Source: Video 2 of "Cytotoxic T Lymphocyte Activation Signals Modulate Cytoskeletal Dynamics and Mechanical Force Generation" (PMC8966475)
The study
The authors activate naïve OT-I CD8+ T cells from mice for three days in vitro with peptide-MHC and the co-stimulatory protein B7-1 (two signals, 2SI), or with these plus the cytokine IL-12 (three signals, 3SI). They then compare the cytoskeleton and the forces at the contact that the cells form with a stimulatory surface.

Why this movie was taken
It is part of the live imaging of actin at this contact. One 2SI cell (left) and one 3SI cell (right) express F-Tractin-EGFP, which labels F-actin (shown in grey; brighter means more label near the glass). The cells are on a glass coverslip coated with anti-CD3 antibody, which triggers the T cell receptor. TIRF microscopy images only a thin layer next to the glass. The printed clock runs from 0 to 300 s, about 1 s per frame; whether 0 s is the moment of first contact is not stated. Scale bar 5 µm.

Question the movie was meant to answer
How is F-actin arranged at the contact, how do it and the cell edge change over time, and do the two cells differ?

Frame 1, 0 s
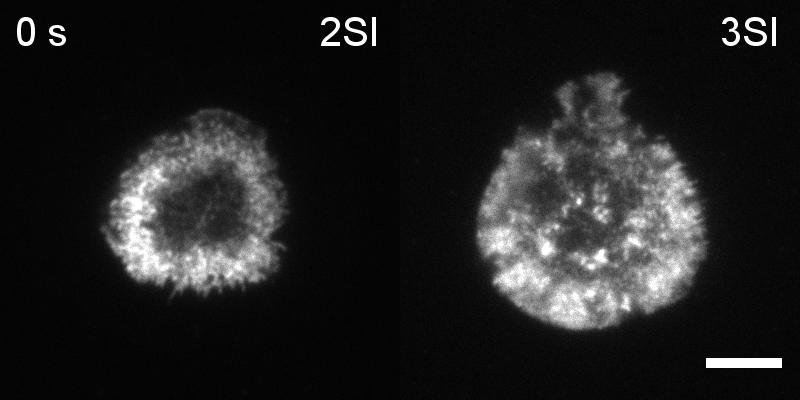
These cytotoxic T cells are treating the anti-CD3 glass as a target cell. In T cells generally, receptor triggering drives Arp2/3-dependent branched actin assembly at the rim, which pushes the membrane outward. Actin then flows inward and is disassembled toward the centre, with myosin II contracting arcs farther in. This flow carries receptor clusters and transmits force, and in CTLs granules are released where central actin has thinned (PMC4448150). The movie asks whether IL-12 during priming changes this machinery.

Both cells are already well spread at clock 0, so the earliest contact has passed. The 2SI cell, roughly 12 µm across, has the classic synapse layout: a thick F-actin ring around an F-actin-poor centre crossed by a few faint strands. Short spikes along part of its margin are probably filopodia or retraction fibres, while a dimmer, smoother lobe on the opposite side may be a thin lamellipodium.

The 3SI cell covers more glass, about 16 µm across, with broad, smooth-edged actin lobes, a separate ruffled extension, and bright foci scattered within an incompletely cleared centre. The foci might be actin-rich protrusions pressing on the glass. In TIRF, dark regions could also be membrane lifted off the glass. One frame cannot show which edges are advancing.

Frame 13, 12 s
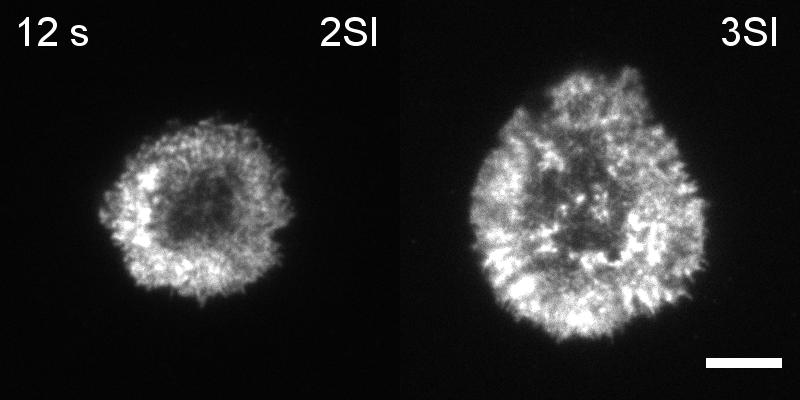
Both cells pull F-actin inward from the rim while they remodel their margins. Actin texture behind the 2SI edge moves toward the centre at about 55 nm/s; in the 3SI cell the outer 2 µm flows at about 70 nm/s, but the flow is not detectable farther in. This fits assembly at the edge feeding a centripetal flow. The 2SI cell's F-actin-poor centre already narrows from about 6 to 5 µm. The 2SI cell also gives up its thin lobe: the sheet behind the lobe's rim dims first, leaving a faint arc of F-actin that is gone by about 8–10 s, which fits a lamellipodium whose actin supply stopped, although the membrane lifting out of the TIRF layer would look similar.

The 3SI cell is still gaining ground: its lower margin advances roughly half a micrometre and its ruffled extension widens. The smooth lower edge becomes serrated, with radial streaks behind it. Because spikes reach beyond the old edge, they are probably growing actin bundles rather than retraction fibres.

Its central foci stay nearly in place, so the rim flow does not sweep them along. Foci bordering the centre extend into a brighter, irregular band, suggesting local actin assembly or accumulation there.

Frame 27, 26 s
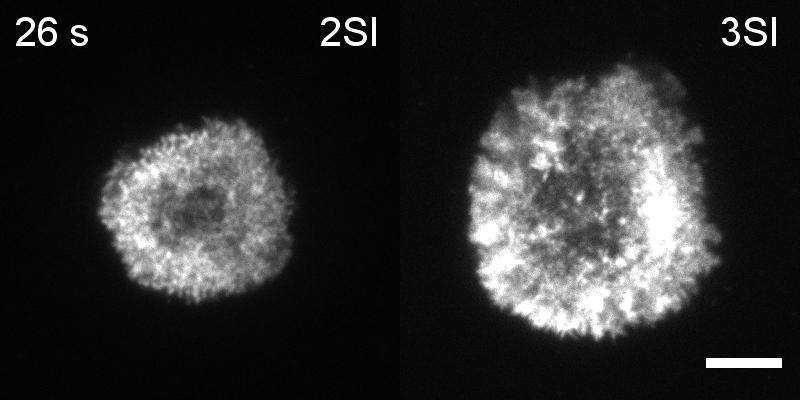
Both cells put more F-actin against the glass, but in different places. The 2SI cell hardly changes its footprint, yet its ring thickens inward: the F-actin-poor centre narrows from about 5 to 3 µm, with intermediate signal filling its border, and the bright patch on one flank evens out. The ring's inner border advances at about 60 nm/s, close to the 55 nm/s at which actin flows inward through the ring. The flow therefore probably delivers actin to the centre faster than it is disassembled there, although local assembly or the central membrane settling closer to the glass could contribute. Thin sheets briefly extend at its margin, so edge probing continues without net spreading.

The 3SI cell fills the gaps beside its ruffled extension, merging it into a rounder contact. From about 17 s, F-actin builds up along one flank into a dense band. The band stays near the same place although its texture flows inward at about 75 nm/s, so actin is probably being assembled and lost there continuously rather than stored. The lower part of that flank advances about 1 µm, and a dim, thin lobe, probably a new lamellipodium, appears above it. The foci bordering the centre break up, while some within it persist.

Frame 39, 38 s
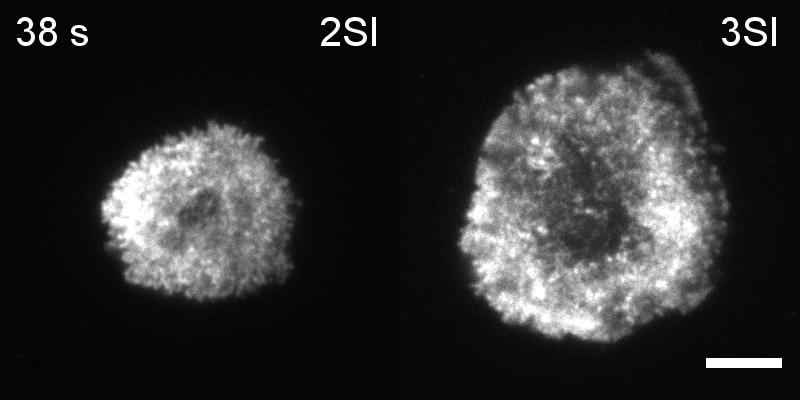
The two centres now diverge: the 3SI cell clears F-actin from its centre while the 2SI cell keeps filling in. In the 3SI cell, foci that had persisted in the centre fade or thin out, most completely in its lower half, leaving a darker zone with a sharper border by 34–38 s. They dim largely in place, so local disassembly is more likely than outward transport, though the membrane lifting off the glass could contribute. The rim of this cell flows inward at about 70 nm/s, so clearing requires loss of actin at the inner border to outpace delivery. The dense flank band disperses from about 30 s, so it was a transient build-up, and the ring becomes more even.

The 3SI cell's dim lobe grows into a thin sheet with an actin-rich rim and a dimmer zone behind it, supporting the lamellipodium reading. The neighbouring flank advances about 1 µm, while streaks on the opposite side fade as that edge smooths.

The 2SI cell barely changes its area. Its F-actin shifts toward one flank, spikes persist around its margin, and its small central gap narrows further, to a little over 2 µm.

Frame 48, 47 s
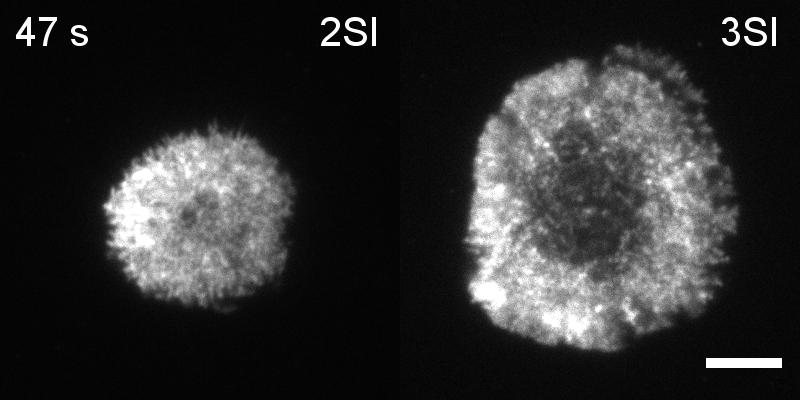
The 3SI cell extends its central clearance upward while continuing to spread, so actin loss inside and growth at the edge run together. The cluster of foci bordering the upper centre shrinks from about 44 s and is mostly gone by 47 s, leaving a rounder F-actin-poor zone about 7 µm across with only faint puncta. The foci again dim largely in place, favouring local disassembly, though membrane lift remains possible.

Its lower margin and the flank below the thin lamellipodium advance about half a micrometre. That flank grows radial spikes, probably actin bundles, and the lamellipodium's smooth rim frays, while the opposite flank straightens and pulls in slightly. A dense F-actin patch builds at the lower corner from about 44 s, and a cleft opens at the upper margin, suggesting that neighbouring edge sectors are regulated separately.

The 2SI cell keeps its footprint nearly constant. Fine spikes lengthen along its upper margin and a faint sheet appears below, but its central gap shrinks to two small spots, so the centres diverge further.

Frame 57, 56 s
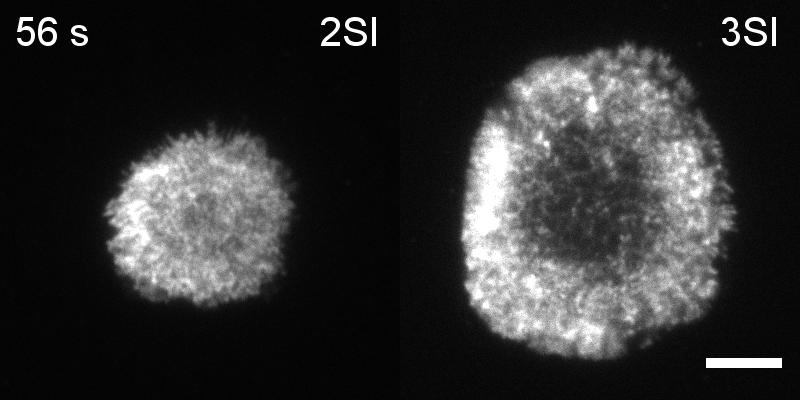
The 3SI cell shifts its strongest F-actin build-up from one sector of the ring to the next while its inward flow runs at its fastest, about 95 nm/s against about 75 nm/s in the 2SI cell. Despite this supply its F-actin-poor centre widens by about 1 µm, so actin must be lost quickly where the flow reaches the centre. Inside, only a fine mesh and changing puncta remain, suggesting residual turnover.

Separate patches brighten along the straight flank from about 50 s and fuse by 54–56 s into a dense band about 2 µm wide, as the patch at the lower corner disperses. Because the patches grow in place before merging, local assembly is likelier than one patch sliding along the edge, though closer apposition could add to it. The flank loses its spikes and edges outward, and the lower margin gains about half a micrometre. The cleft at the upper margin closes by about 53 s, and F-actin fills behind the thin lamellipodium's rim, probably consolidating the sheet into the ring.

The 2SI cell's central spots fade into a faintly dimmer area and its bright flank weakens, leaving F-actin nearly even across an almost unchanged footprint.

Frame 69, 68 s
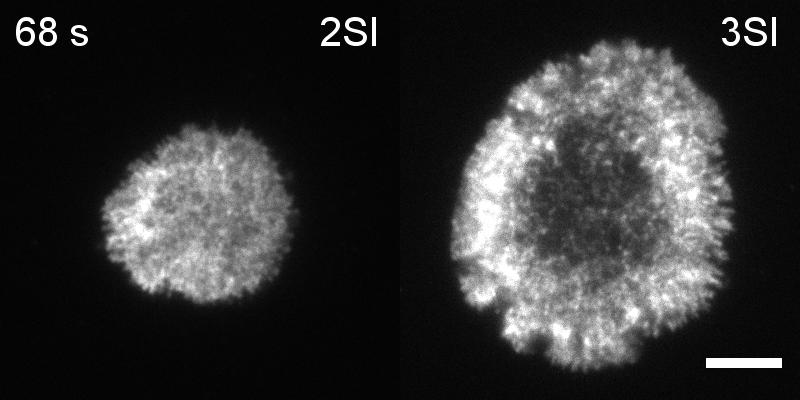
The 3SI cell turns its F-actin-rich flank into new contact area while breaking its lower margin into separate lobes. The dense band peaks at about 60–62 s, then dims and spreads as the flank beyond it bulges outward by roughly 0.7 µm. The band stays almost in place, yet the actin within it streams inward at about 95 nm/s, so it is a standing zone of rapid assembly and loss rather than a fixed block of actin. Assembly there probably outran the inward flow and pushed the membrane forward, though the frames do not measure force.

The lower margin develops radial streaks by about 60 s. From 64 s, notches open at its lower corner while neighbouring lobes hold or advance, which supports separately regulated edge sectors. Local retraction or membrane lifting out of the TIRF layer could make the notches. A cleft above the band opens and partly refills by 64 s.

The 3SI centre stays cleared, with only fine strands and flickering puncta, though a cluster of foci persists at its upper border. The 2SI cell keeps its footprint and filled centre. A faint sheet beneath it comes and goes, and its bright flank weakens, then partly recovers.

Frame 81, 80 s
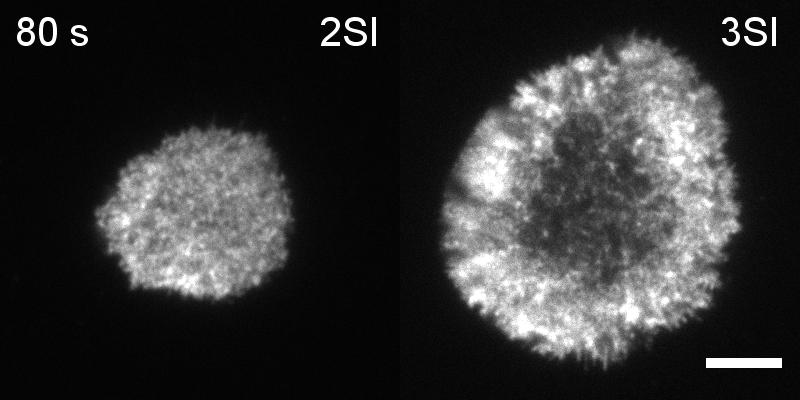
The 3SI cell quickly repairs its broken margin, then splits the neighbouring flank into unequal actin domains. The notches at its lower corner shrink by 70 s and are gone by 72 s, leaving one continuous edge. Closing gaps about 1 µm deep in roughly 4 s is fast for polymerization alone, so lifted membrane probably settled back onto the glass, with new actin helping.

From about 74 s, the flank's long dense band loses F-actin in its lower part while its upper part condenses into a patch about 3 µm wide. A wedge-shaped cleft opens just below the patch from about 76 s. Local contraction could produce both, but uneven assembly or membrane lift would also fit. The flank still gains about 0.7 µm, so the cleft does not stop spreading.

The 3SI centre stays F-actin-poor, although strands blur its border opposite that flank. The 2SI cell's bright flank evens out again, and its footprint and filled centre barely change.

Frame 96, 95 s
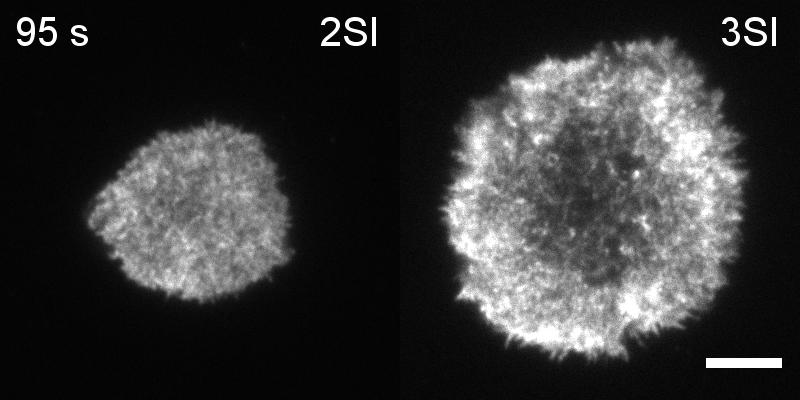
The 3SI cell turns its smooth, split flank into a continuous spiked margin while F-actin begins to creep back into its centre. The cleft deepens and smaller ones open beside it by 85–88 s, then all largely refill by 92–95 s. Meanwhile the dense patch above them disperses, and a thin, dim sheet extends beyond it by about 88 s. That sheet then gains F-actin and short spikes, leaving the edge there up to roughly 1 µm farther out. Membrane apparently advances first and a denser network, with probable actin bundles, consolidates it, although the sheet settling closer to the glass could add brightness. On the opposite flank, F-actin condenses into a new dense patch.

The border of the 3SI centre blurs as a fine mesh and puncta spread into it from the flank side, slightly shrinking its darkest zone. Actin still flows inward through the rim at about 70 nm/s, so continued delivery with slower loss could explain this, as could local assembly or the membrane settling.

The 2SI cell pushes one corner out about half a micrometre as a faint sheet that fills by 95 s, and its neighbouring upper flank, which had drawn in since about 25 s, regains a similar distance.

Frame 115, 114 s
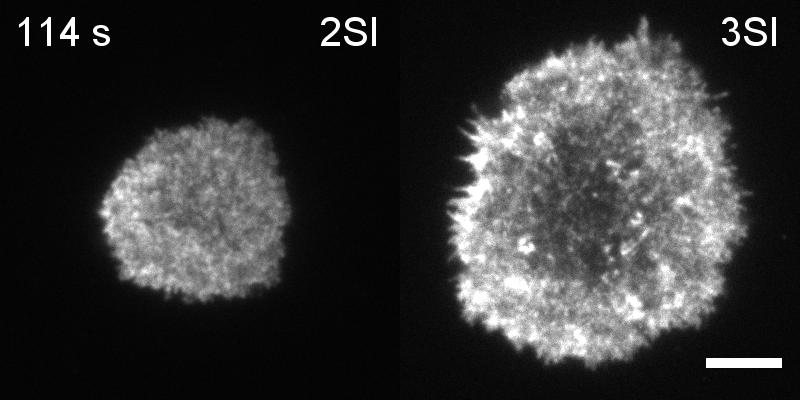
The 3SI cell reverses the flank it has just extended: protrusion gives way to retraction there. The dense patch on the opposite flank peaks at about 98–101 s and fades by about 106 s. From about 104 s, F-actin condenses into a narrow, spiked rim along the flank that had pushed out up to 95 s, as the network behind it thins. The margin between spikes pulls in by up to about 1 µm, leaving a step beside the upper lobe. These spikes are therefore probably retraction fibres or adherent bundles. Inward flow that outruns assembly at the edge, now about 55 nm/s in this cell, could draw the margin back, with or without local contraction. Elsewhere, the lower cleft closes by about 104 s, and a fine spike grows from the upper lobe by 111–114 s.

The 3SI centre fills a little more and renews its foci: a compact punctum persists from about 101 to 108 s, then breaks up as clustered and ring-like foci appear around the border. These could be local protrusions or actin on membrane compartments.

The 2SI cell withdraws its pointed corner by about 0.7 µm, and from about 100 s a weakly dim centre returns and largely stays.

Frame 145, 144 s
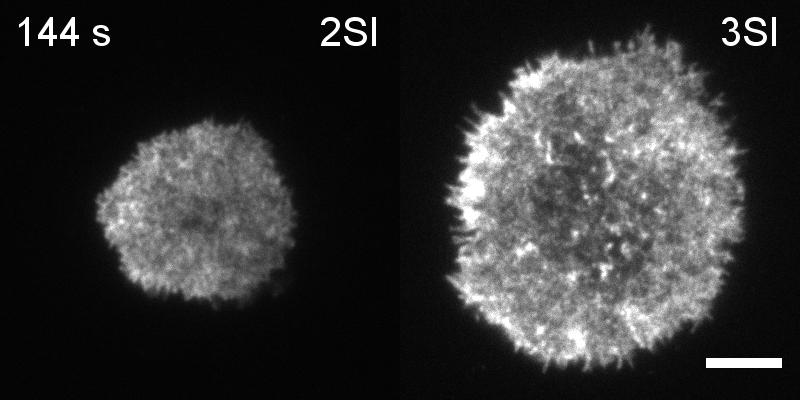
The 3SI cell refills its cleared centre while pulling back part of its upper edge instead of spreading. Its F-actin-poor zone roughly halves in area, as scattered foci and short curved strands appear and a mesh spreads between them. A bright ring-like focus beside it dims and fragments over 30 s without measurable drift, and a lower cluster is nearly as fixed, although actin in the surrounding rim still flows inward at about 40 nm/s. These are therefore probably anchored actin structures uncoupled from the flow.

Along the flank that retracted earlier, the narrow rim thickens into a dense band that persists through about 139 s, then weakens. The edge there now roughly holds, with spikes still projecting. The build-up also reaches the neighbouring upper lobe, most strongly at about 139 s, as that lobe and the top margin withdraw by up to nearly 1 µm, smoothing the step. The spikes left along these edges are probably retraction fibres or anchored bundles, and local contraction with continuing assembly fits the dense rim.

The 2SI cell's faintly dim centre deepens, most clearly at about 137–144 s, suggesting weak renewed clearance. A faint sheet probes its lower corner by 139 s, with almost no change in footprint.

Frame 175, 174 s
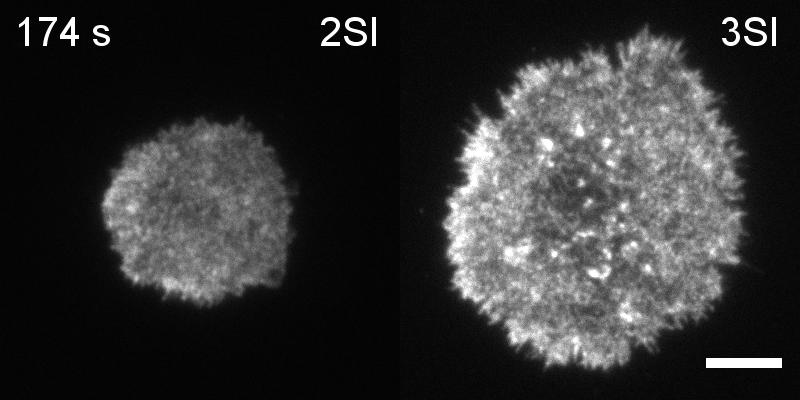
The 3SI cell largely completes the refilling of its centre, gathering part of the actin there into compact, nearly fixed foci. The last F-actin-poor zone shrinks to about 4 µm wide by 154–164 s and then blurs. Curved strands near the upper border give way to compact foci. A lower focus swells by 154–159 s, then thins into a crescent at nearly the same site, and the ring-like site re-brightens at 169 s. This supports repeated local assembly at anchored sites, perhaps protrusions or membrane compartments, rather than inward transport.

Along the flank that had withdrawn, F-actin-filled membrane closes the gaps between spikes by about 164–174 s, bringing the lower part of that edge out roughly 0.7 µm as the dense band weakens. The spikes thus probably act as anchors or scaffolds for renewed lamellipodial growth, so they need not mark lasting retraction. Edge sectors remain independent: a cleft about 1 µm deep opens at the upper margin late in the interval.

The 2SI cell keeps its footprint, with a weakly fluctuating dim centre. Its mean F-actin signal is now about 30% below its peak near 47 s, through bleaching, loss of actin, or both.

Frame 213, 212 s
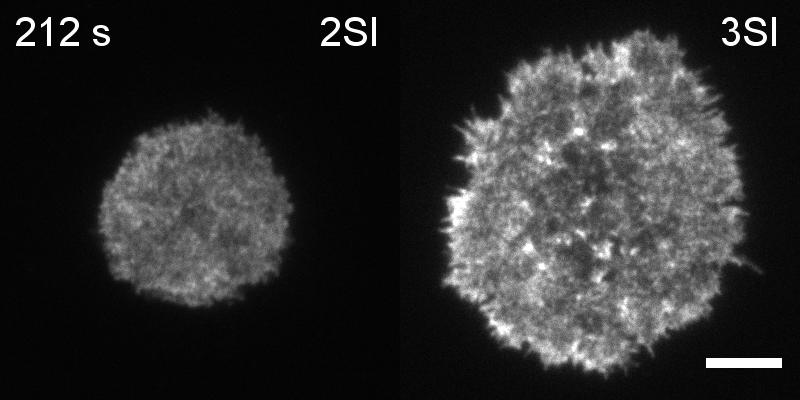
The 3SI cell keeps reshaping one contact locally, with little net spreading, and its actin network becomes patchier. The flank that had refilled condenses a dense patch around 180 s, then pulls in by up to about 1 µm between spikes from about 193 s, as F-actin builds up on the sector just below. Re-extension there was therefore brief, and local contraction or lost actin support could reopen the gap. The upper cleft is bridged, leaves a small dark hole near 199 s, and then gains a dense F-actin patch. A fine spike on the opposite flank brightens and persists, probably a filopodium or an anchored fibre.

F-actin-poor pockets appear behind the upper margin by 206–212 s, while foci outline two central dark zones. The lower crescent becomes a strand, a punctum and then a rod near the same place, supporting anchored turnover, though membrane lift could deepen the dark pockets.

The 2SI cell pushes out one corner by about half a micrometre at 187–193 s, then rounds up, keeping its footprint and a small dim centre.

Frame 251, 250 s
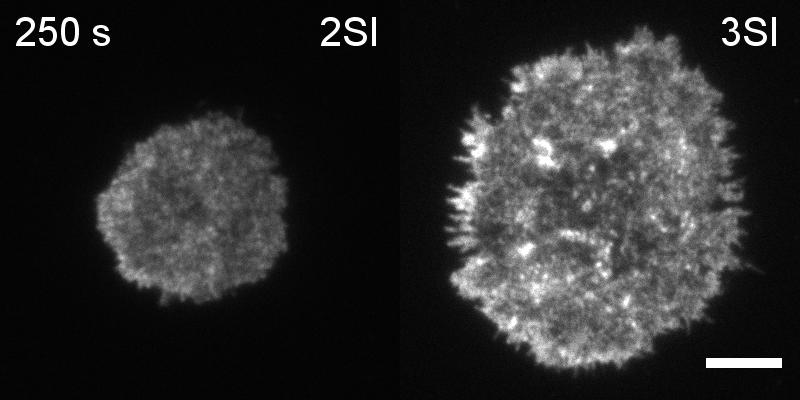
The 3SI cell turns more of its margin into a spiked fringe while reorganising its central actin, again without net spreading. Along the flank that held the dense patch, F-actin redistributes into a comb of short bundles by 237–250 s. The edge between them pulls in by up to about 1 µm while their tips stay near the old boundary, so these are probably retraction fibres or anchored bundles. The network behind thins late, consistent with local contraction or lost actin supply. The opposite flank also becomes more serrated, whereas the pockets behind the upper margin refill.

Centrally, an upper pair of foci grows at nearly the same site from about 231 s into a cluster about 2 µm long, while a mid-central punctum fades after 226 s, supporting independent local turnover. Lower foci give way to a beaded arc about 4 µm long by 250 s, bordering a refilled pocket; actin may be assembling along a membrane boundary there.

The 2SI cell's dim centre broadens until about 244 s, then partly refills, with little change in footprint.

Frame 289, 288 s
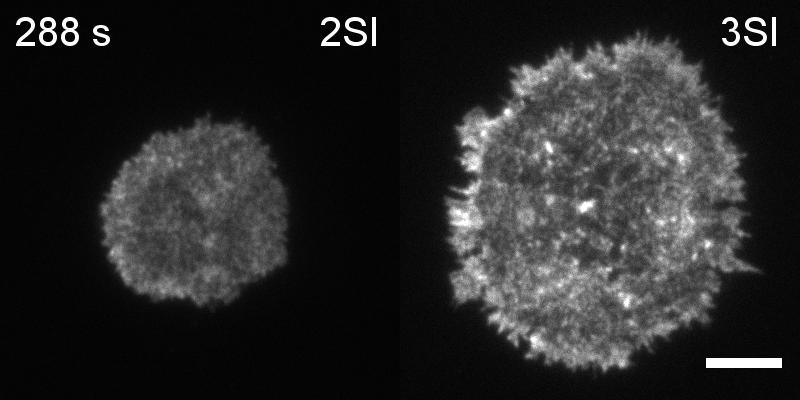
The 3SI cell converts its spiked flank into separate actin-filled lobes while replacing one set of fixed central structures with another. Along that flank, the comb of short bundles fills in from about 263 s, giving three broad lobes divided by clefts about 1 µm deep at 288 s. The bundles therefore probably guided or anchored renewed membrane growth, as in the earlier refilling. The upper margin splits into smaller notched sectors, and the persistent spike on the opposite flank gains a broader, actin-filled base by 282 s.

Centrally, the upper cluster briefly looks ring-like, then fragments to a short rod at its old site. A nearby punctum brightens from about 263 s into a focus over 1 µm long without measurable drift, again favouring local assembly over inward flow. The beaded arc lengthens to about 6 µm, outlines a dark pocket, then breaks up, so it was transient.

The 2SI cell's dim centre broadens again, and one corner sharpens at about 269–275 s, then withdraws by nearly half a micrometre.

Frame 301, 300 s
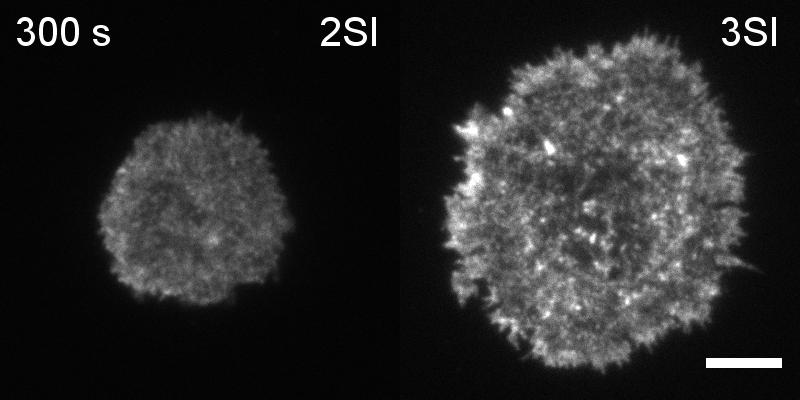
The 3SI cell is still exchanging one set of fixed actin structures for another, while the edge repairs itself sector by sector. The large mid-central focus fragments from about 294 s into small puncta at the same site, while the upper rod grows to about 1 µm long without measurable drift. This again favours independent local assembly and disassembly over inward flow, which has slowed in this cell to about 20 nm/s by this stage, against about 45 nm/s in the 2SI rim. On the lobed flank, one cleft pinches into an actin-rimmed hole by 296 s and largely fills by 300 s, so neighbouring lobes probably fuse around it before membrane and actin fill the gap. The uppermost lobe becomes spikier, with F-actin condensing at its base, which fits local contraction.

The 2SI cell extends a faint sheet at its lower corner from about 294 s, with little net gain, and keeps its weakly dim centre.

The movie ends with the 3SI contact roughly 21 by 22 µm, against about 13 µm for 2SI, and with patchier actin and a more serrated edge. Over these last 50 s its edge moves no more than the 2SI edge, so it is no longer the more dynamic margin. One cell of each kind cannot establish that IL-12 causes this.

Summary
Both cells treat anti-CD3 glass as a target and run the same machine: F-actin made near the edge flows inward through the rim throughout the movie.

At 0 s the 2SI cell, about 12 µm across, has an F-actin ring around a poor centre. The ring's inner border closes at about 50–60 nm/s, close to the measured inward flow of about 55 nm/s, so flow probably carries actin into the centre, which fills by about 56 s. A weak dim centre returns from about 100 s. Contact area barely changes, and flow settles at about 45 nm/s.

The 3SI cell spreads from about 16 by 17 µm to 21 by 21 µm by 95 s, absorbing its ruffled extension. Its flow peaks near 95 nm/s at 45–65 s, while its centre clears (by 47 s, widest at about 60–90 s). The centre then refills, mostly between 95 and 155 s, gaining nearly fixed, transient foci, as flow slows steadily to about 20 nm/s. After spreading stops, neighbouring edge sectors keep extending and withdrawing by up to about 1 µm, leaving spikes that are sometimes filled in again. Local assembly, disassembly and contraction probably drive this, but membrane moving toward or away from the glass could also change the TIRF signal. Mean signal falls by about 45% in the 2SI cell (from 47 s) and about 25% in the 3SI cell (from 114 s), through bleaching, actin loss or both.

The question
The movie answers this partly. It shows arrangement and change well: the 2SI cell goes from ring (0 s) to nearly even F-actin (56–95 s). The 3SI cell goes from an incompletely cleared contact (0 s) to a cleared centre (47–90 s), then to a patchy network with foci and a spiked, lobed margin (174 and 300 s). The two cells clearly differ in contact size, early spreading, F-actin texture and edge serration. They do not differ lastingly in edge motion: from about 150 s the 3SI edge moves no more than the 2SI edge, and its flow becomes the slower one. One cell per condition cannot show that IL-12 is responsible, unknown contact times could offset the two histories, and F-Tractin levels may differ. Forces and myosin are not reported here; in the study's separate myosin movie, of other cells, myosin is sparse in the outermost 1–2 µm and denser farther in.

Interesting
1. Central F-actin clearance reverses in the 3SI cell, and the 2SI centre fills and then weakly dims again. In other CTL work, granules are released where actin is sparse and actin recovers only after secretion (PMC4448150), but there granules reach the synapse after about 6 min, so refilling here may be a different, earlier event. The change in signal is clear, its meaning uncertain. Test: image F-actin with a degranulation reporter and a membrane marker, timed from first contact.

2. The 3SI centre clears when inward flow is fastest and refills as flow slows, so loss of actin at the inner border, not supply alone, probably sets the clearance. Foci there typically drift at less than about 15 nm/s, apparently uncoupled from the flow. In other primary T cells, WASP builds such foci at receptor clusters (PMC4355629); they could also be protrusions or actin on membrane compartments. I am fairly confident about the slowing and the near-fixed position, not the identity or cause. Test: co-image receptor clusters, WASP and membrane, and inhibit Arp2/3 or cofilin-driven disassembly.

3. Spiked 3SI margins refill between the spikes (164–174 s and 263–288 s), so spikes may anchor or guide renewed protrusion. Refilling is well supported, guidance speculative. Test: label membrane and integrins, perturb formins or myosin II, and track whether the same spikes persist through retraction and refilling.

